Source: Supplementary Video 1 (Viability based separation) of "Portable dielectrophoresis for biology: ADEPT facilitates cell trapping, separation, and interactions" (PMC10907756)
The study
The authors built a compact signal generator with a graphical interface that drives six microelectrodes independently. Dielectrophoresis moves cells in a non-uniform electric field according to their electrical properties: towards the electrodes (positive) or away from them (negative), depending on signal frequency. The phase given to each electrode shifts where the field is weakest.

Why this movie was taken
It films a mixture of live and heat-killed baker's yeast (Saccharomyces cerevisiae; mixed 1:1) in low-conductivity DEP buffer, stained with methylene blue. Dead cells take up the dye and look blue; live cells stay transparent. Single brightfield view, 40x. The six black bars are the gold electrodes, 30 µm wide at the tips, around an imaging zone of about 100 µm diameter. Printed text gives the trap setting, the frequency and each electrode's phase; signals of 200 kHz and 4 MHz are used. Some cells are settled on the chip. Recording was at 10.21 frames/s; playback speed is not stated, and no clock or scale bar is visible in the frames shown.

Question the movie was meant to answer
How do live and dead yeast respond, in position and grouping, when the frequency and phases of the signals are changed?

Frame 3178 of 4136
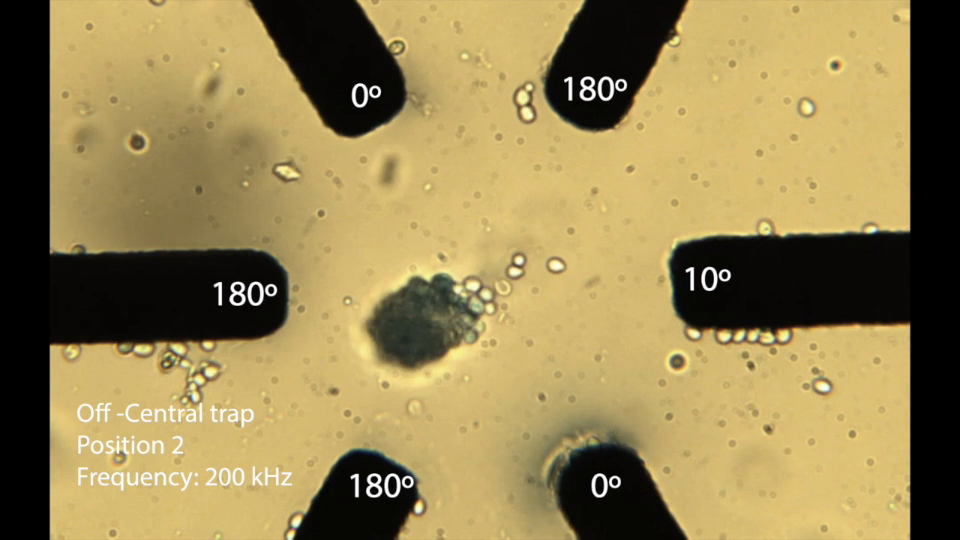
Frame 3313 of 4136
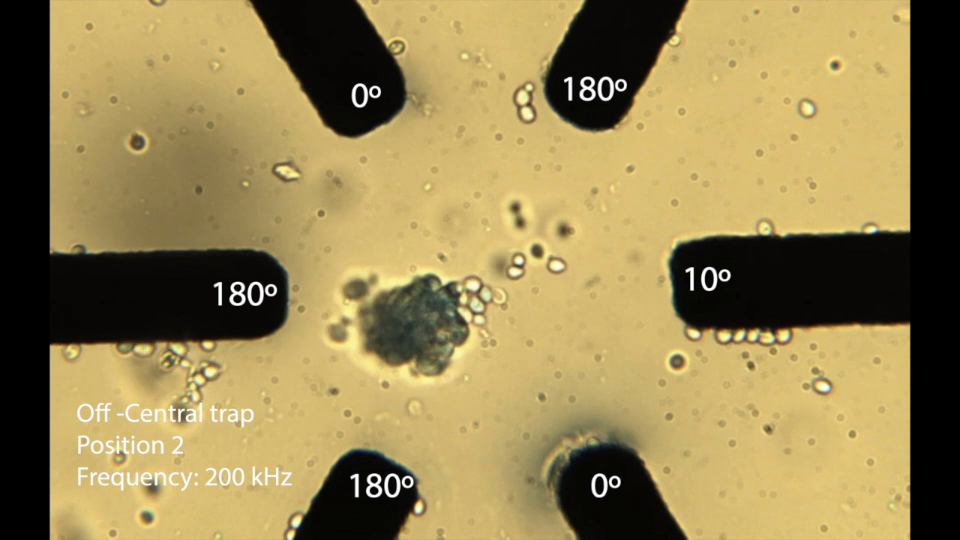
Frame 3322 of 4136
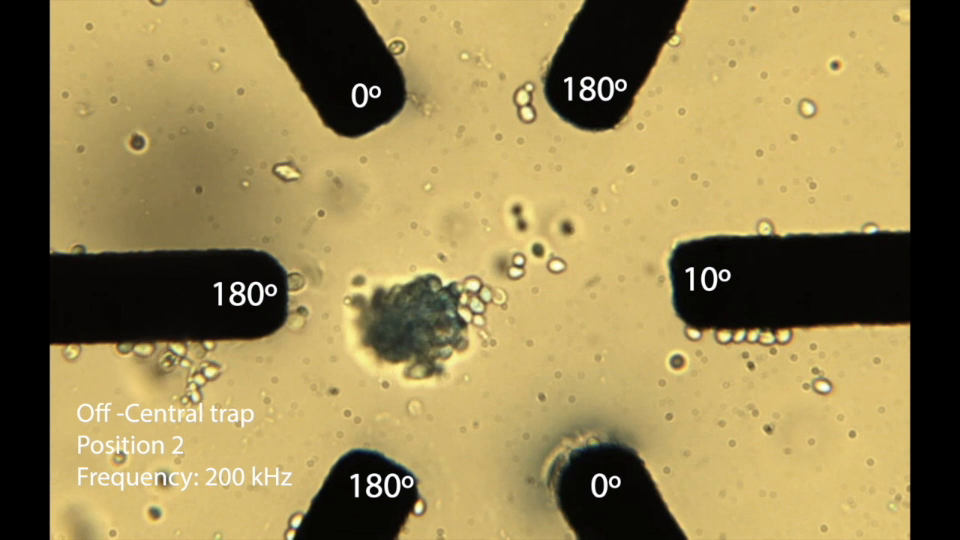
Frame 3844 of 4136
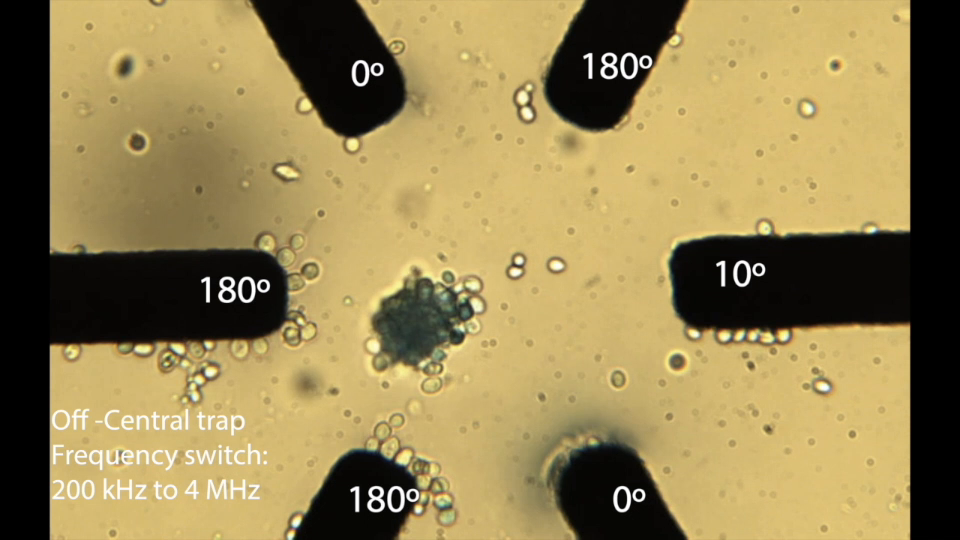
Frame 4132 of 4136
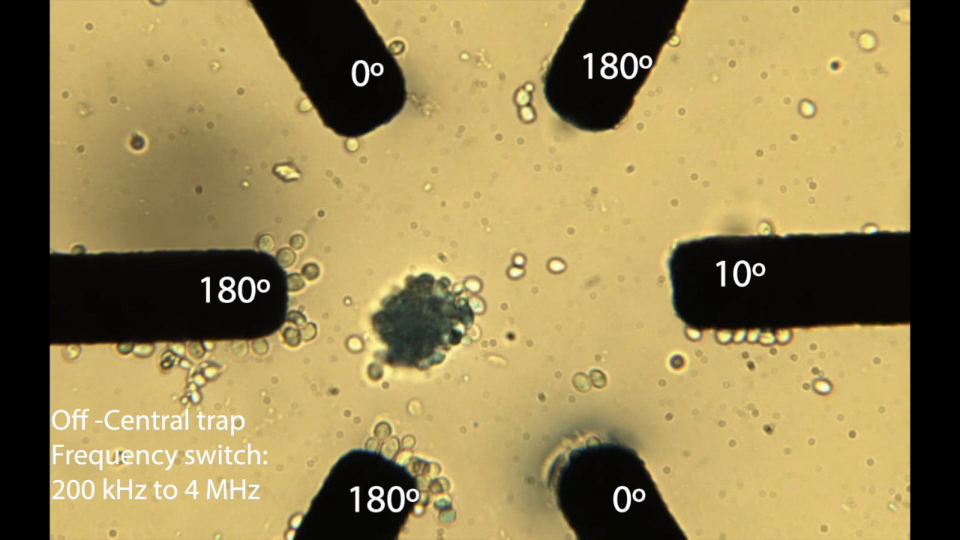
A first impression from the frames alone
Separate objects leave the 4 MHz ring along the same route. Seen in sampled frames: a dark-rimmed oval (3423, 3541, 3659), then a pale cell (3777, 3844, 3895), then a pale pair (3895, 4013, 4132) occupy successive positions along nearly the same path. All seem to bypass the nearby lower 180° tip and head for the gap between two nearly in-phase electrodes. The notes describe only the last two. A blurred dark pair also lies progressively closer to the right electrode in the previous 4 MHz period (2479, 2597). Attraction to the strongest field would more simply take live cells to a tip or a 0°/180° gap. A repeated route used by both pale and dark objects suggests a steady flow driven by field or heating, or an unrecognised field feature. If so, some live cells are lost past the tips, and not every outward move is evidence of positive dielectrophoresis. Identity across the sampled gaps is inferred.

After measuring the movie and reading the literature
Three yeast objects drift along one route
In one stretch of one movie, three yeast objects moved away from the heap region along nearly the same path instead of joining an electrode or the heap, but only one was clearly seen to leave and the cause was not tested.

At first: the cause of this motion is untested. There are no tracer beads, voltage series or height measurement, and the only 200 kHz control at this setting is too short (21 kept frames).

At 4 MHz live yeast should go to the electrodes while dead yeast stay heaped in a weak-field trap. The first reader saw objects leaving between the lower-right and right electrodes instead. Tracking confirms that three objects, an oval, a pale cell and a pale pair, rise past the lower-right tip on paths within about 11 um of each other. One of the three, the pale cell, clearly leaves. The oval crosses the gap line but blurs and bends towards the right electrode; the pair is still inside when the movie ends.

Several parts of the first reading fall. The pale cell turns dark as it loses focus, so colour at a distance does not separate cell states. The earlier dark pair ends at the right electrode tip. In the longer earlier period with the same printed setting there were no clear exits, and one blurred object came in. The other live/dead movie shows no obvious repeat, by eye only.

Could liquid flow be responsible? Suspended cells crossed the lower-left gap inward 29 times and never outward in the two Position-2 4 MHz periods, and not at all in Position 1, where about six were expected. That suggests a stream that depends on the setting, though time and cell supply also changed. I withdraw a stronger claim that entry moves to the opposite gap: the count there was three in, two out. A simplified field model shows a clear initial climb in field strength for one object of three; the others mostly move down it inside the ring, so plain repulsion remains a serious rival. The model also misplaces the off-centre heap when given the printed phases, so force directions are provisional. Supplementary Fig. S1 might resolve this; I did not open its image.

The passages and Figs 3 and 4 of the source paper do not describe this route. Electrothermal flow taking over near the crossover frequency is known for human cells (PMC3988152). What remains new is small: three yeast objects on a similar path in one period. Tracer beads, a voltage series and a swapped phase pattern would be needed to say why.

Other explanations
1. Repulsion (negative dielectrophoresis) alone, sliding down the weak-field valley, about 30%. For: (a) within the ring and (b) beyond the tip move down modelled |E|^2; both phase sets make this gap weak. Against: (c) climbs first, (a) climbs at its faint end.
2. Passive leakage, evaporation or drift in the open drop under a coverslip, about 13%. For: open chamber; no flow-off control. Against: lower-left entry is absent in Position 1, though time is confounded.
3. Weak attraction towards the lower-right tip, then passing it, about 5%. For: first leg of (c). Against: 0 of 3 are captured there, and (a), (b) then descend the modelled field.
4. Chance resemblance of three unrelated tracks, about 6%. n is 3, with no repeat.
5. Splice or tracking error, about 1%. The objects are visible in the raw kept frames.

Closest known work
Nearest: PMC3988152 (passages opened). Human cells in non-uniform AC fields; near crossover the dielectrophoretic force vanishes, electrothermal flow dominates and smaller objects follow convective rolls. Same: the mechanism I infer. Left as new: only that three yeast objects in a six-electrode phase trap took a similar path to an in-phase gap.
PMC7408174 (passages opened): electrothermal and electro-osmotic drag can match the dielectrophoretic force near an electrode edge. Same: motion is not always dielectrophoresis. Differs: single held particles.
PMC10971919 and PMC10145383 (not opened, search openings only): simulated dielectrophoresis with electrothermal flow, and a multiphase electrothermal pump.

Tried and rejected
Live and dead cells on one route: not shown, focus changes pale to dark. Earlier dark pair as a precedent: ends at the right tip. Steady one-way exit stream: not supported. My own claim that entry switches to the upper-right gap in Position 1: withdrawn, 3 in and 2 out. My own claim that pure repulsion fails for the whole route in all objects: withdrawn, clear in 1 of 3. Field model with printed phases: fits the central trap (475,285 against about 485,295) but not the off-centre traps. First electrode outline was misplaced for two electrodes, redone. Speeds in um/s not given, playback speed being unknown.

